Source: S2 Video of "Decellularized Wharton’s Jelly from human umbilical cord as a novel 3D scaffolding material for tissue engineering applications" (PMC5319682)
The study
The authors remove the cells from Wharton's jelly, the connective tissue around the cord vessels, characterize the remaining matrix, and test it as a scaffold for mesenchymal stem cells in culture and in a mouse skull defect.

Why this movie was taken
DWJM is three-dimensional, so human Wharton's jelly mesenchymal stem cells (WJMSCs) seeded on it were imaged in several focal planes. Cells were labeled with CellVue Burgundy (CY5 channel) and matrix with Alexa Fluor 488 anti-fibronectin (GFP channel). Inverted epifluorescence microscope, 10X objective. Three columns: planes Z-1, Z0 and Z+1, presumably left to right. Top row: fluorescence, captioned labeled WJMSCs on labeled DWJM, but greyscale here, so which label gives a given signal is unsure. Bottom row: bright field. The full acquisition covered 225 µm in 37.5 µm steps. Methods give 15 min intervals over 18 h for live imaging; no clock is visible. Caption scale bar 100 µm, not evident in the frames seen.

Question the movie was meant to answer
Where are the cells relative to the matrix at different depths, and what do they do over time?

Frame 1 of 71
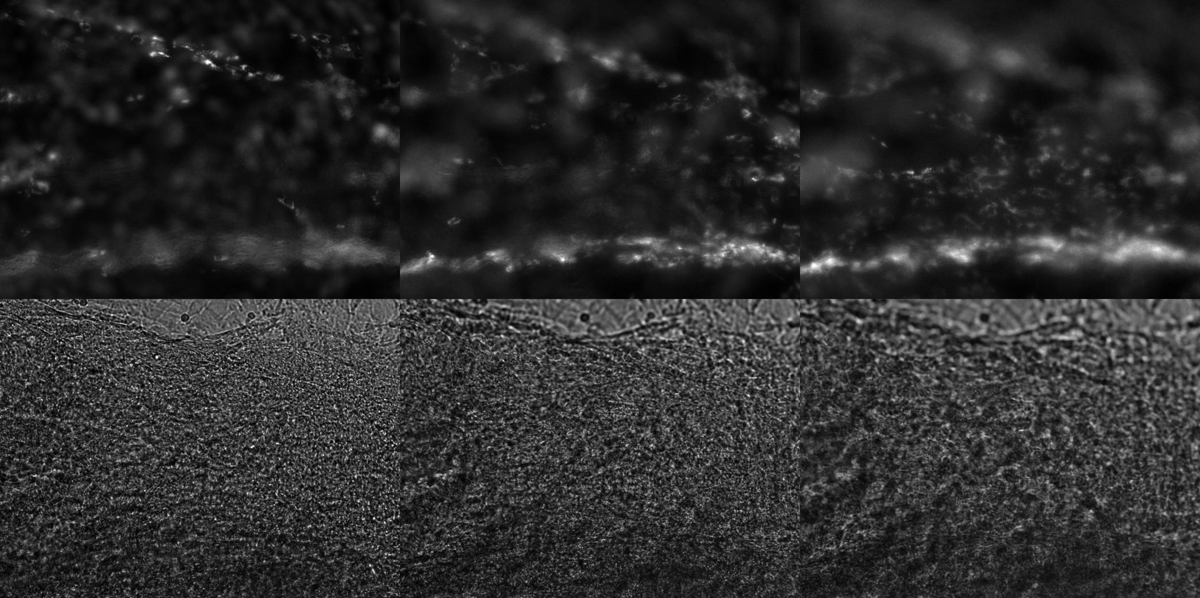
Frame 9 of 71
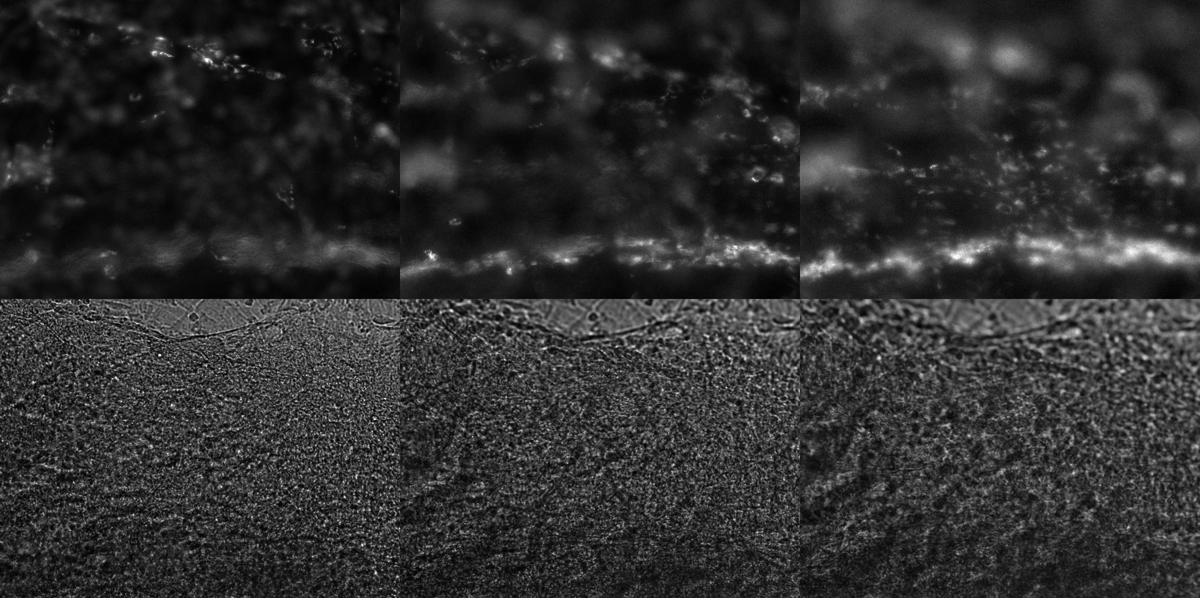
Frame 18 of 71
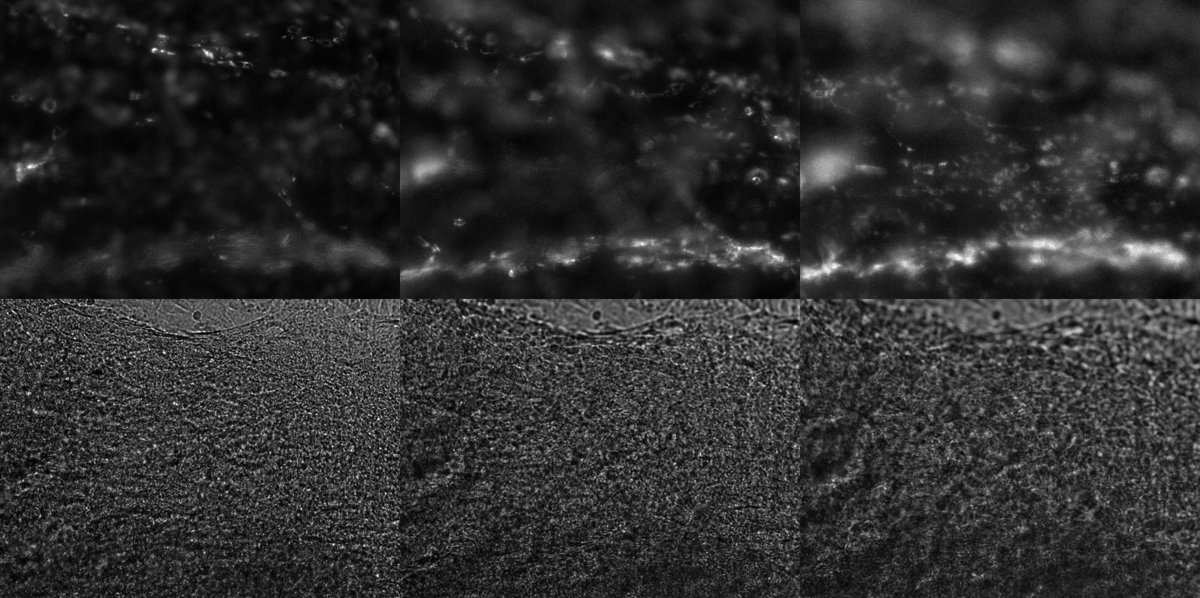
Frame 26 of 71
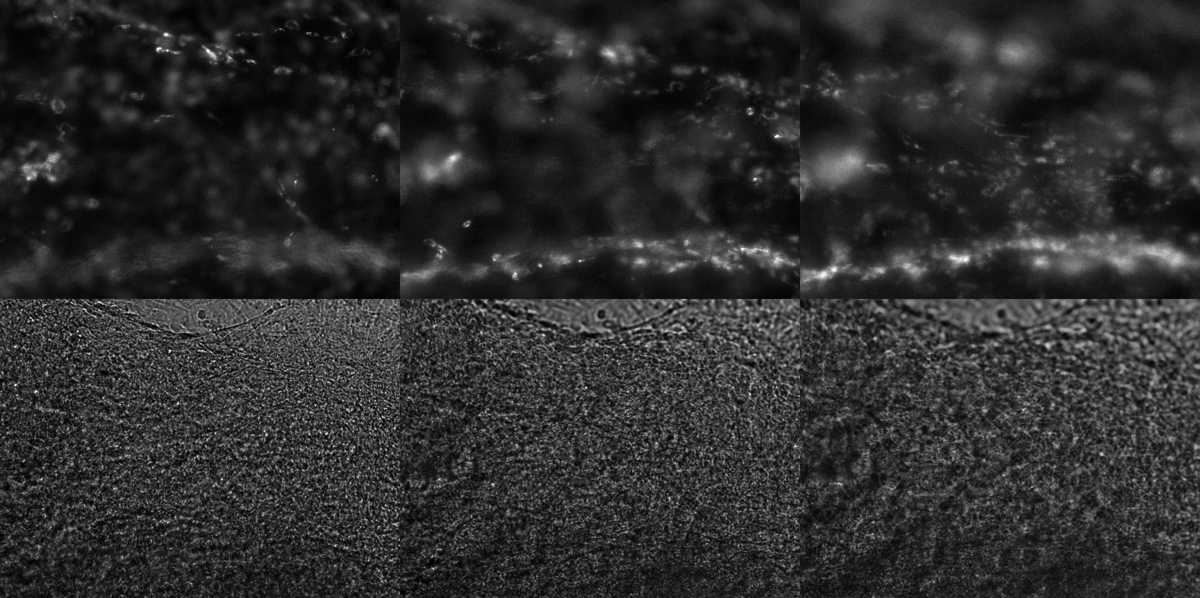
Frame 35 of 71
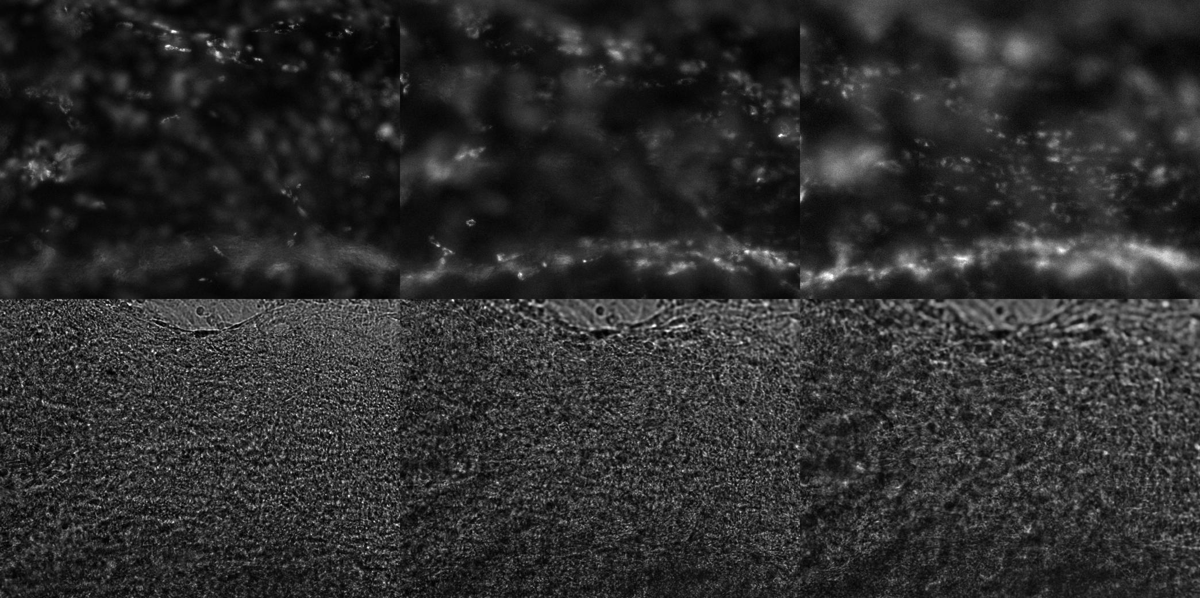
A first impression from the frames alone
The reseeded matrix changes shape anisotropically: wider across the band, shorter along it. Seen in frames: landmarks separate across the band by about 10-14% and approach along it by about 5% (measurements from the notes). The effect appears in all planes. Lateral drift or a change of magnification cannot produce opposite changes on two axes. Established: mesenchymal stem cells can contract collagen matrices. Inference: cells aligned with the fibres may pull lengthwise and make the matrix bulge crosswise. Because projected area rises slightly, simple contraction is not enough, and swelling, relaxation or settling of the soft gel could contribute. The background does not mention that the scaffold deforms.

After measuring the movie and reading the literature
Stem-cell-seeded cord matrix shortens lengthwise and widens
In one filmed piece of cell-free umbilical cord matrix reseeded with stem cells, the visible region became about 5% shorter along its fibres and about 10-11% wider across them over roughly 18 hours; whether the cells caused this was not tested.

What cannot be settled comes first: neither movie has a cell-free, fixed or myosin-blocked scaffold, and thickness is not measured. The shape change is seen; its cause is inferred, from one field of one scaffold.

In S2 the visible matrix widens across the bright band by 10-11% and shortens along it by about 5.3%. Bootstrap intervals exclude zero in 3 of 3 bright-field planes, which share structure and are not independent. Signs agree in 6 of 6 panels; block by block, widening appears in 27 of 27 and shortening in 26 of 27. The method recovers an imposed stretch, gives zero for rigid drift and inverts when run backwards. The band descends while the margin notch rises. Leaving out the band strip, widening is 6.9-10.1%, so part of it is local to the band.

Tilt would need roughly 200 um of height change; focus shows about one 37.5 um plane, largely constant. A local fold opening near the band is not excluded.

Shortening slows late while widening continues. In whole-field bright field, frames 50-71 add 2.3-2.4 points of widening and 0.2-0.3 of shortening. But shortening continues slightly away from the band, and clearly in fluorescence, so I do not claim that it stops. The widening is about four times that of an isotropic volume-conserving solid, so a second contribution (flattening, edge traction, delayed relaxation) is likely but not proven; a fibrous network alone could do it.

Cell pull is plausible. The shortening axis is near the fluorescent features, though texture is weakly aligned. In S1 the seeded scaffold retracts, with cells bridging to the dish, and strains reach -22% and -4.5%. That repeats the shortening, 1 of 1, but not the widening, 0 of 1, and S1's axis is about 30 degrees off its texture. ACTA2 falls steeply in these cells by day 4. Swelling alone is unlikely, since decellularized Wharton's jelly equilibrates in minutes and this piece had been wet for over a day.

The paper mentions cells seeming to pull matrix in S1; no strain or scaffold deformation turned up in the text searched or in figures 1, 4, 5 and 6. MSC-derived cells are known to shorten collagen scaffolds, and smooth muscle compacts collagen anisotropically, perpendicular to the cells. What is left is a strain measurement in this matrix with opposite signs on two axes: real, modest, and a new case of a known kind. A cell-free piece imaged in the same way would decide the cause.

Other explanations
1. Drift, zoom or tracking bias: rejected (<0.02). Opposite signs, null 0.0/0.0%, reverse tracking inverts.
2. Rigid tilt or unfolding: about 0.1 as main cause. Levelling that gains 10% needs about 25 degrees, roughly 200 um of height (about 1.9 um/px, inferred from the S1 scale bar). Sharpest plane stays Z0 at the band and Z-1 at the top right, about one 37.5 um plane apart. Against rejection: top-left Z0 sharpness rises 7.5 to 21.6, and widening is larger near the band, so a local opening fold is possible there; with the band strip left out +6.9 to +10.1% remains.
3. Passive settling/flattening without cell force: about 0.2 as sole cause. For: area rises, smooth course. Against: does not by itself shorten one axis; S1 area shrinks.
4. Osmotic swelling: about 0.05 as sole cause. Freeze-dried decellularized WJ reached swelling equilibrium within 5 min (PMC8963334); here the matrix was wet overnight and then about 24 h with cells.
5. Cells bridging to the dish pulling the piece wider: about 0.25 as contributor. Visible bridges in S1; not resolved in S2.
6. Migrating cells mistaken for matrix: <0.05; bright-field texture gives the smaller residuals.

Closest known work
Nearest opened: PMC3382645, vascular smooth muscle cells in collagen, displacement fields over hours; anisotropic compaction mainly PERPENDICULAR to the cell long axis in ring gels; cytochalasin D partly reverses single-cell displacement. Same: cell-driven anisotropic matrix strain by correlation. Differs: cells, reconstituted collagen, opposite axis.
PMC6772000 (opened): marrow MSC-derived myofibroblasts in collagen scaffolds shorten and build tension on KCl through non-muscle myosin IIA. Same: MSC-derived cells shorten a collagen scaffold. Differs: minutes-scale stimulated shortening; no transverse strain in the passages read.
PMC8963334 (opened): decellularized WJ swelling and modulus. PMC7118204 (opened): disc cells on DWJM; no match for contract, shrink, swell, deform. PMC2691583: abstract only.
Left as new: a strain measurement in reseeded DWJM, with lengthwise shortening and crosswise widening, in 1 field. Searches covered titles and abstracts of open papers only.

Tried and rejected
- Claim that shortening 'nearly stops' by frame 50: narrowed to 'slows' after the fixed-point bootstrap.
- First flow run gave no output, presumably the time limit; repeated.
- S1 dish-drift estimate discarded: window has migrating cells, implausible value. S1 is judged on relative strain; one tracked point stays within about 5 px of an embedded dark inclusion through frame 19. S1's strain fit is weaker than S2's: points leave the field and the piece loses focus.
- S1 mask area not used: mostly the piece leaving field and focus.
- Automatic notch detection unreliable.
- Expected S1 to show widening; it did not.

